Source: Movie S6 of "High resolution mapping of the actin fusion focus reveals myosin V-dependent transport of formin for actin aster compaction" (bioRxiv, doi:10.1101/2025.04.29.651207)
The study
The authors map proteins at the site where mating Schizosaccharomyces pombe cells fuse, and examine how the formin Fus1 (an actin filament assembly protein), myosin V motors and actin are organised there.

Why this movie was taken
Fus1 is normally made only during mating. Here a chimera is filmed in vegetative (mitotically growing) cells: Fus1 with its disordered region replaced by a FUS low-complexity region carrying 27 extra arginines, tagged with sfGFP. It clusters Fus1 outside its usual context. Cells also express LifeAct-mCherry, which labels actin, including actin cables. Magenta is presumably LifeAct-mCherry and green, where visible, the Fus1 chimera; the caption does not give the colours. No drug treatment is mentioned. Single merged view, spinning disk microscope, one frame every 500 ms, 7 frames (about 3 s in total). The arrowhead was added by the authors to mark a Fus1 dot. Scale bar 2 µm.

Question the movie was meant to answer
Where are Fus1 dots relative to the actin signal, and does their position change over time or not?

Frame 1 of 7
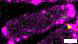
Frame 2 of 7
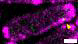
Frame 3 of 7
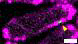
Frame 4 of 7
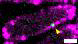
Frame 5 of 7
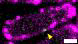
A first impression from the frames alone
The Fus1 cluster runs pole to pole without reversing and takes progressively longer steps. Seen: the arrowed dot moves about 0.3, 0.7, 1.2, 1.4, 2.7 and 2.4 µm in successive intervals, always along the same side and never backward after joining the strand. Known: Fus1 is a formin that normally works at the fusion focus, and formin elongation in yeast is well below these speeds at a 0.5 s interval. Inference: the cluster is carried as cargo, probably by myosin V. The rising step size suggests changing conditions, such as more engaged motors, release from a tether near the start pole, lower drag, or transfer from a cable with mixed polarity to one pointing at the far pole. The step change falls near mid-cell, where cables from the two poles would overlap. This is one dot, and the absolute speed depends on the stated interval.

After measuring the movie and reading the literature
Formin dot crosses yeast cell, slow then fast
In one yeast cell, a spot of an actin-building protein creeps away from one end and a spot is at the other end three seconds later; the transport is what the authors report, and whether one spot really sped up at the end is not established.

The tests that would decide the unusual part are missing or went against it. Myosin on this dot, cable polarity, timestamps and other actin-labelled cells are not available. A shape test run on this movie does not favour steady fast carriage: a dot moving at 5 µm/s should be smeared unless exposed for about 50 ms or less, and in frames 6 and 7 it is compact.

Fission yeast normally makes the formin Fus1 only when mating; here a clustered form is present in growing cells with labelled actin. The counted material is one dot in one cell. It is the brightest green object in 7 of 7 frames, and Fig. 5C shows it in a separate green channel. Its steps are 0.40, 0.73, 1.17, 1.45, 2.73 and 2.38 µm. The last two exceed the first four, but the last is shorter than the fifth, so the first reader's steadily lengthening steps should be narrowed to a slow start and a faster finish. It never turns back.

For frames 1 to 5, motor transport is the best reading. The dot lies on a bright actin strand in frames 2 to 4. In other cells the paper shows Myo52 travelling with such foci, no long runs without filamentous actin, and far fewer after Myo52 depletion. A slow start is ordinary enough to recur in 2 of 14 other dots followed, most clearly in Movie S4. Why it starts slowly is untested: leaving a tether, gaining motors and some axial motion all fit.

For frames 5 to 7 the evidence is mixed. None of the 14 dots exceeded 1.5 µm/s, although my search radius could not record much faster hops. Published Myo52 cargo moves at about 1.2 µm/s (PMC3386988). The actin on the straight path is dim, and the spot more than doubles in brightness at the end. Another cluster entering focus therefore remains a serious rival, as does stop-and-go motion. In favour of one dot, no frame has two spots or none, and a Myo52-labelled vesicle in Fig. S4A moves about 3-4 µm/s by my reading, so such speeds are not out of reach. A skipped frame is unlikely between 6 and 7 and undecided between 5 and 6, where actin similarity is lowest but not at the right pole.

The cargo conclusion and these seven frames are in the preprint. What is left as new is the step sizes of one dot. The polarity switch at mid-cell is speculation. Faster imaging of many small foci with labelled Myo52 and recorded times would settle it.

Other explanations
1. Identity switch: the frame-6/7 spots are one or two other clusters entering focus, about 25%. For: one focal plane assumed; integrated green 622, 546, 1375 in frames 5, 6, 7; no streak; actin gap. Against: exactly one dot in 7 of 7 frames, same side, same direction.
2. Uneven or skipped frames, about 8%: would make the later speed about 2.5-2.9 µm/s. Successive actin correlations 0.886, 0.891, 0.881, 0.870, 0.838, 0.870; two-frame pairs 0.75-0.83. 6-7 looks like one interval. 5-6 is the lowest pair, but the right pole is high there (0.876) and the left and middle low (0.782, 0.804), so a skip is neither shown nor excluded. Fig. 5C labels even 0.5 s.
3. Stop-and-go: same dot, hopping between frames and slow while exposed. Fits the compact shape; cannot be separated from short exposure or from rival 1.
4. Hidden axial motion, under 5% as full explanation: constant 3D speed would need 2.1-2.5 µm depth per early step, about 9 µm over four steps (arithmetic); may contribute to the slow start.
5. Formin elongation or cable flow: possible for step 1 only (inference; For3 flow model PMC2605553).
6. More motors, lower drag, polarity switch at mid-cell: no test possible here.

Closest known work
Nearest: the source preprint (opened), same movie, same cargo conclusion. Left as new: only the step sizes, in one dot.
PMC3386988 (opened in part): exocyst dots move to poles on actin cables at about 1.2 µm/s, Myo52-dependent. Same transport; different cargo, no fast late phase in the passages read.
PMC9671092 (opened in part): Fus1 in mitotic cells forms foci recruiting Myo52; no long-range runs in the passages read.
PMC2605553 (opened in part): For3 dots follow cable retrograde flow; a formin moved by flow, not as fast cargo.
PMC4833314 (opened in part; abstract): myosin V delivers vesicles on cables; no speed found.

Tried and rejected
Two automatic linkers on S5 joined panel edges and noise and gave false jumps; discarded. A local follower replaced them. In S10 panel 1 its last speeds sit at its search limit while the dot stays near one place, so I count them as tracker slips; S7b may contain a slip too. Skipped-frame test: against a skip at 6-7, inconclusive at 5-6. Streak simulation: against steady 5 µm/s unless exposure was about 50 ms or less. Constant 3D speed: rejected by arithmetic. Could not be run: Myo52 on this dot, cable polarity, timestamps, focal depth, more LifeAct cells. Searches for fission yeast Myo52 speed and for myosin V cargo that accelerates found no closer open paper; the 2001 and 2002 speed papers cited by the source were not found there.

